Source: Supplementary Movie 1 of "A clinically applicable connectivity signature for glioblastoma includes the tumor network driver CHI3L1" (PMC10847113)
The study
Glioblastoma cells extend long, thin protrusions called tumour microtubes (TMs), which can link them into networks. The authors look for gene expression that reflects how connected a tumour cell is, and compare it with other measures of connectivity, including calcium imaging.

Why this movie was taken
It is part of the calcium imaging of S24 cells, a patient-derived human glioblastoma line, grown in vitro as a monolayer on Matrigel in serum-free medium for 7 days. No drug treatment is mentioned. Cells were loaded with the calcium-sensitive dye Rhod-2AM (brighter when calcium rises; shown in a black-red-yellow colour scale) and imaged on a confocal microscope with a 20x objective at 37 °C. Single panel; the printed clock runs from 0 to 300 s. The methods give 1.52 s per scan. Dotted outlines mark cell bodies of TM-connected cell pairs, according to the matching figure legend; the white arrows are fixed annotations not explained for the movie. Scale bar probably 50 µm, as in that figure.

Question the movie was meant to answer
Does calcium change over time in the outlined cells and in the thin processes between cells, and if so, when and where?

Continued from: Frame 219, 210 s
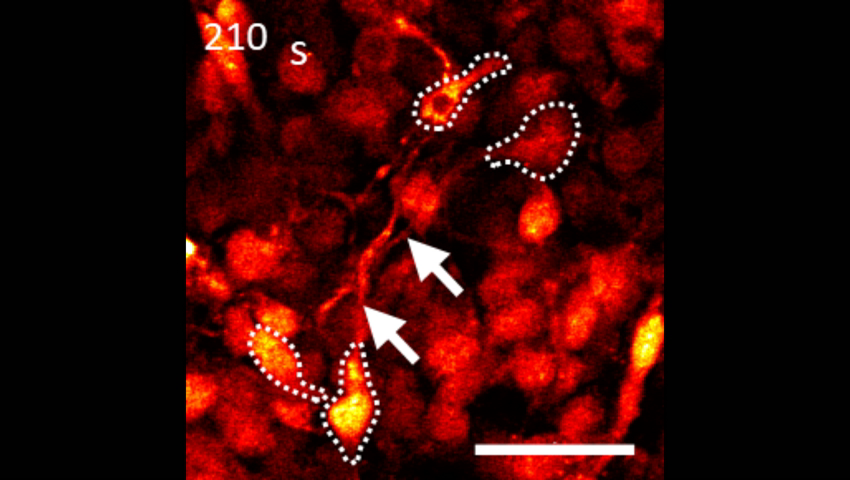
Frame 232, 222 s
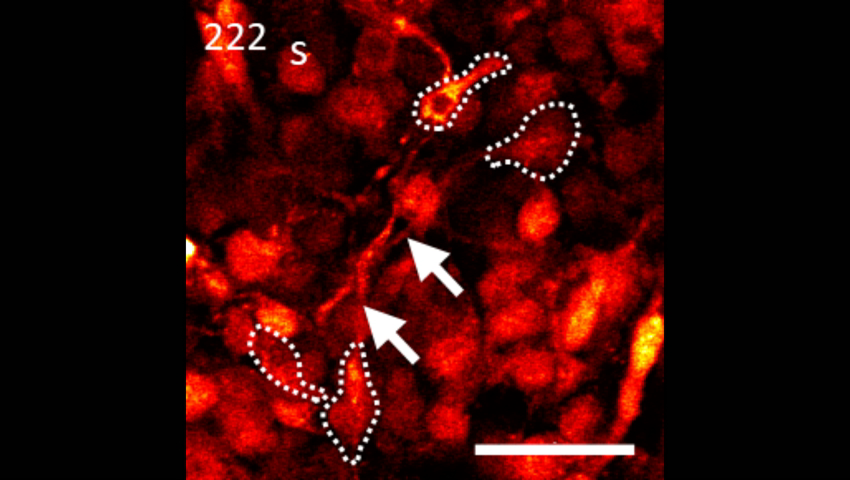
The lower outlined pair now clears its calcium, each cell on its own schedule. The partner's body falls through 212-216 s, while the oval cell stays high to about 214 s and returns to baseline by 220-222 s. Pumps such as SERCA probably drive both recoveries. In the partner, a strip along its tapered end and into the body stays raised, much as the oval cell kept one after its first transient, suggesting mitochondrial uptake or local release.

The oval cell's second transient launches no visible wave: the process near it only dims, and the teardrop cell stays quiet through 222 s. Firing of that body is therefore not sufficient to start the 64-72 s wave, which weakens the case that it was the trigger then, though the process may be less excitable now.

A short segment of another thin process, between the central round cell and the crowded region, brightens faintly around 218-220 s, too weakly to show a direction; the very thin process that carried the 168-172 s signal stays quiet. In the crowded region, an elongated cell and its thin process brighten by 220-222 s, but no continuous link is visible.

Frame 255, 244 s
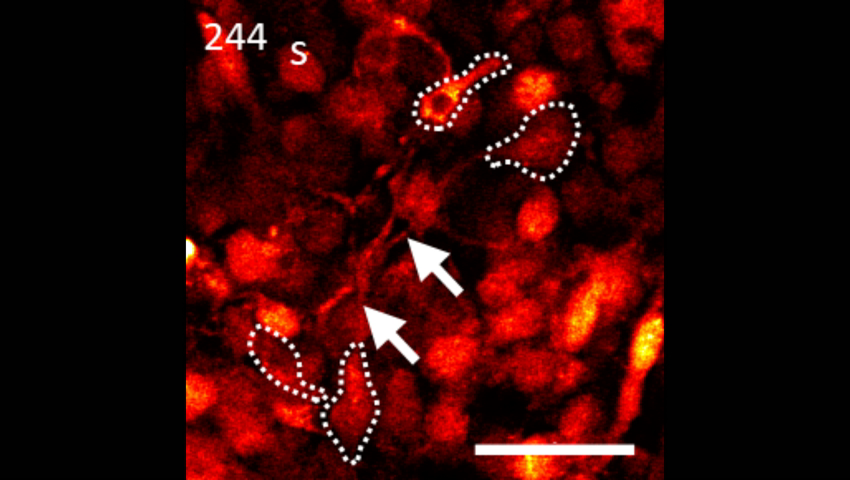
The bright outlined cell fires again, rising from 226 s through its body and tapering process, peaking at 228 s and back at baseline by 232-234 s, 40 s after its last peak. No new wave follows along the second microtube, so a full transient in that body is not enough to start one. In the lower pair, the oval cell stays flat while calcium keeps draining from its partner and from the microtube, both much dimmer by 244 s. The central round cell also fades.

The round cell beyond the bright cell's tip surges at 242-244 s while that cell is at baseline, further weakening the idea of obligatory co-firing, though a delayed signal remains possible. The neighbouring teardrop cell stays quiet.

The side branch near the bead brightens again at 230-232 s, together with the bead and a faint strand running toward the microtube, then fades. This resembles the 172-182 s activity and comes about 4 s after the bright cell's peak, as the bead's rise did at 130 s, so outward spread is possible but a junction is not proven.

Elsewhere, the upper corner cell peaks near 230 s and an elongated crowded-region cell at 228-232 s. The edge cell beside the latter dips at 230-236 s and rises again by 244 s, so these two adjacent cells are out of step.

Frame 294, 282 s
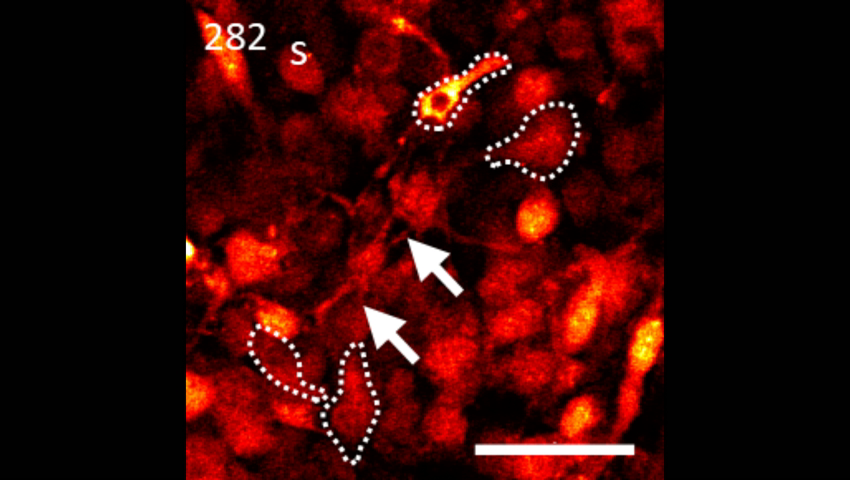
The outlined cell that was bright from the start fires twice more, at 254-256 s and again at 282 s, with recovery between. These gaps of about 27 s match or slightly shorten the 30-40 s gaps seen since 158 s, so the cell behaves like a repetitive, somewhat irregular oscillator whose stores refill within half a minute. The upper cell and its adjoining process surge at 250 s, about 4 s before the first, much as they preceded its 70 s transient, so gap-junction or ATP triggering is possible; no such surge is seen before the second, so it is not required.

About 8 s after the first transient, the beaded process and its strand toward the microtube brighten modestly. Similar activity followed the cell's firing near 126 and 228 s, which tentatively favours a link. Yet no wave reaches the oval cell's partner, so body firing alone does not ensure transmission.

The small cell below the oval cell's neck fires again at 262 s, after gaps of 88 and 90 s, suggesting an intrinsic oscillator. By 282 s a rounded body beside the microtube, between the arrows, also rises; its trigger is unclear.

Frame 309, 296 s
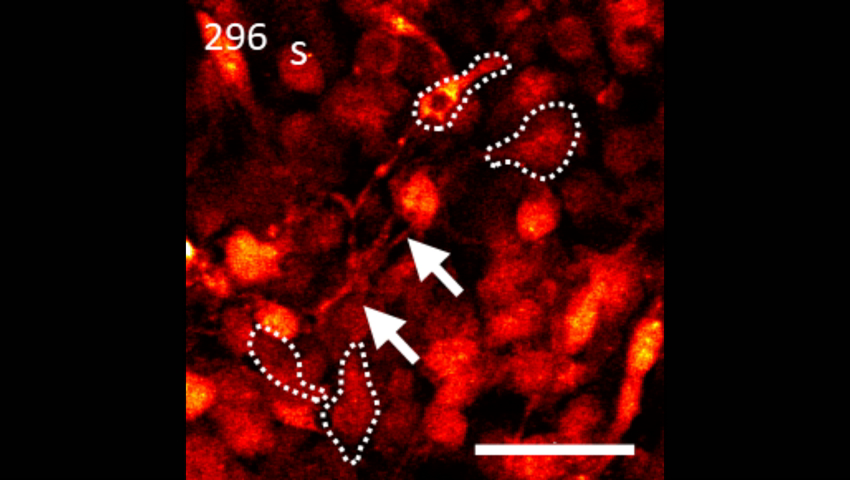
The teardrop-shaped outlined cell makes another modest calcium transient, similar in size to its 202 s rise and smaller than its 72 s one. It had been creeping up since about 278 s; it climbs faster from 284 s, peaks at 286 s and is back near baseline by 294-296 s. The nearest stretch of its microtube brightens with the body rather than before it, so no incoming wave is seen and the cell can evidently respond without one. Its slow rise began before the bright outlined cell's 282 s transient, which makes that cell an unlikely trigger, though released ATP could have boosted it.

After the bright cell's peak, the beaded process and its strand toward the microtube brighten gradually, forming an almost continuous path by 296 s. Another delayed rise after this cell fires strengthens a link to it, although the lower pair stays silent.

A crowded-region cell surges to a peak at 290 s and loses most of it by 294 s, consistent with rapid store release and pumping. It fired at intervals of 42-52 s from 54 s on, so it is probably a rhythmic cell. The rounded body between the arrows fades, while the central round cell rises by 294-296 s.

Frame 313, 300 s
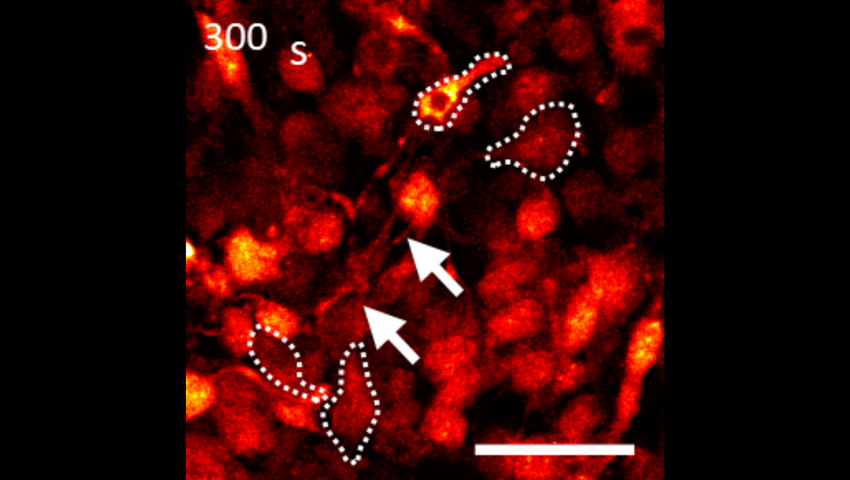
The bright outlined cell begins another rise, through its body and tapering process, from 298 s, under 20 s after its 282 s peak. That is a short gap for this cell, though it fired twice within 6 s at the start, so its timing is variable rather than steadily quickening, and the recording ends before this peak is resolved. The beaded strand from the previous rise is already fading, so that delayed signal was transient and still reached no outlined body.

Near the oval cell, the dim round neighbour rises by 298 s, while a thin curved process along the oval cell's far side and a spot at its neck brighten by 298-300 s. This strand and spot have lit together several times, including near 12 and 116 s, with the oval body and its partner flat, so they most likely belong to a separate process crossing the neck.

A round cell near the side branch jumps between 298 and 300 s, as rapid store release would produce. It has fired every 50-65 s or so throughout, so this spike probably follows its own rhythm; the branch rises at much the same time, but contact is not resolved.

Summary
These glioblastoma cells hold resting calcium low, raise it in brief transients, probably by ER release, and clear it within seconds to tens of seconds, probably by pumps. Most firing was asynchronous, with nearby cells often silent, and several cells fired repeatedly at fairly regular intervals. Against this background, two thin processes consistent with tumour microtubes carried waves. The oval cell fired at 60-62 s, then a wave climbed one process at roughly 15-20 µm/s and the teardrop cell rose at 70-72 s. The bright outlined cell fired at 188 s, a wave left its neighbourhood at 190 s along a second process at about 12 µm/s, and the lower partner fired at 198-202 s; the teardrop rose modestly at 202 s as well. Those speeds suggest regenerative release rather than diffusion alone. The bright cell was the most active outlined cell, peaking near 8, 14, 70, 126, 158, 188, 228, 255 and 282 s and rising again at 300 s. The teardrop cell also rose near 20 and 286 s, and the oval cell fired again at 210 s without launching a visible wave. Coupling therefore appeared occasional rather than obligatory.

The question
Calcium clearly changes in all four outlined cells and in the processes between them. Frames at 62-82 s show oval cell, process and teardrop cell active in sequence; frames at 188-210 s show bright cell, second process and partner. The movie therefore answers whether and when clearly, to about 2 s, and where mostly. Both waves have a visible direction: toward the teardrop in the first, toward the partner in the second. It only partly answers whether one cell signals to another. A gap remains beside the oval cell, and the second wave starts where the bright cell meets the upper cell's process, so its source is not certain. Each full sequence was seen once, so independent firing, released ATP or a shared trigger remain possible, and Rhod-2 gives no absolute calcium concentration.

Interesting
Transmission seems conditional. Of the bright cell's nine resolved transients, only the one at 188 s was followed by a wave to the partner. Microtube excitability or ER store filling may gate passage. Confidence: moderate that transmission varied, low on cause. Test by uncaging IP3 repeatedly in one cell, with and without gap-junction block or ATP-degrading apyrase.

Several unmarked cells look rhythmic: one crowded-region cell fired six times every 42-52 s, an upper corner cell five times every 58-64 s, and the small cell below the oval cell's neck at 84, 172 and 262 s. Other glioma work describes pacemaker-like cells whose rhythmic calcium activity depends on the potassium channel KCa3.1 and spreads to the network [PMC11269341]. Confidence: moderate for rhythm in the first two, low for the third, and low that any drives its neighbours, which did not consistently follow. Test with hour-long recordings, KCa3.1 inhibition and ablation of single rhythmic cells.

The first microtube's lower stretch stayed raised after the wave, still visible at 172 and 210 s, long after the connected bodies had recovered from that wave. Mitochondria may hold calcium or dye there, since Rhod-2 can accumulate in them [PMC12271852], or local release may continue. Confidence: high for persistence, low for mechanism. Test with separate mitochondrial and cytosolic genetically encoded sensors.

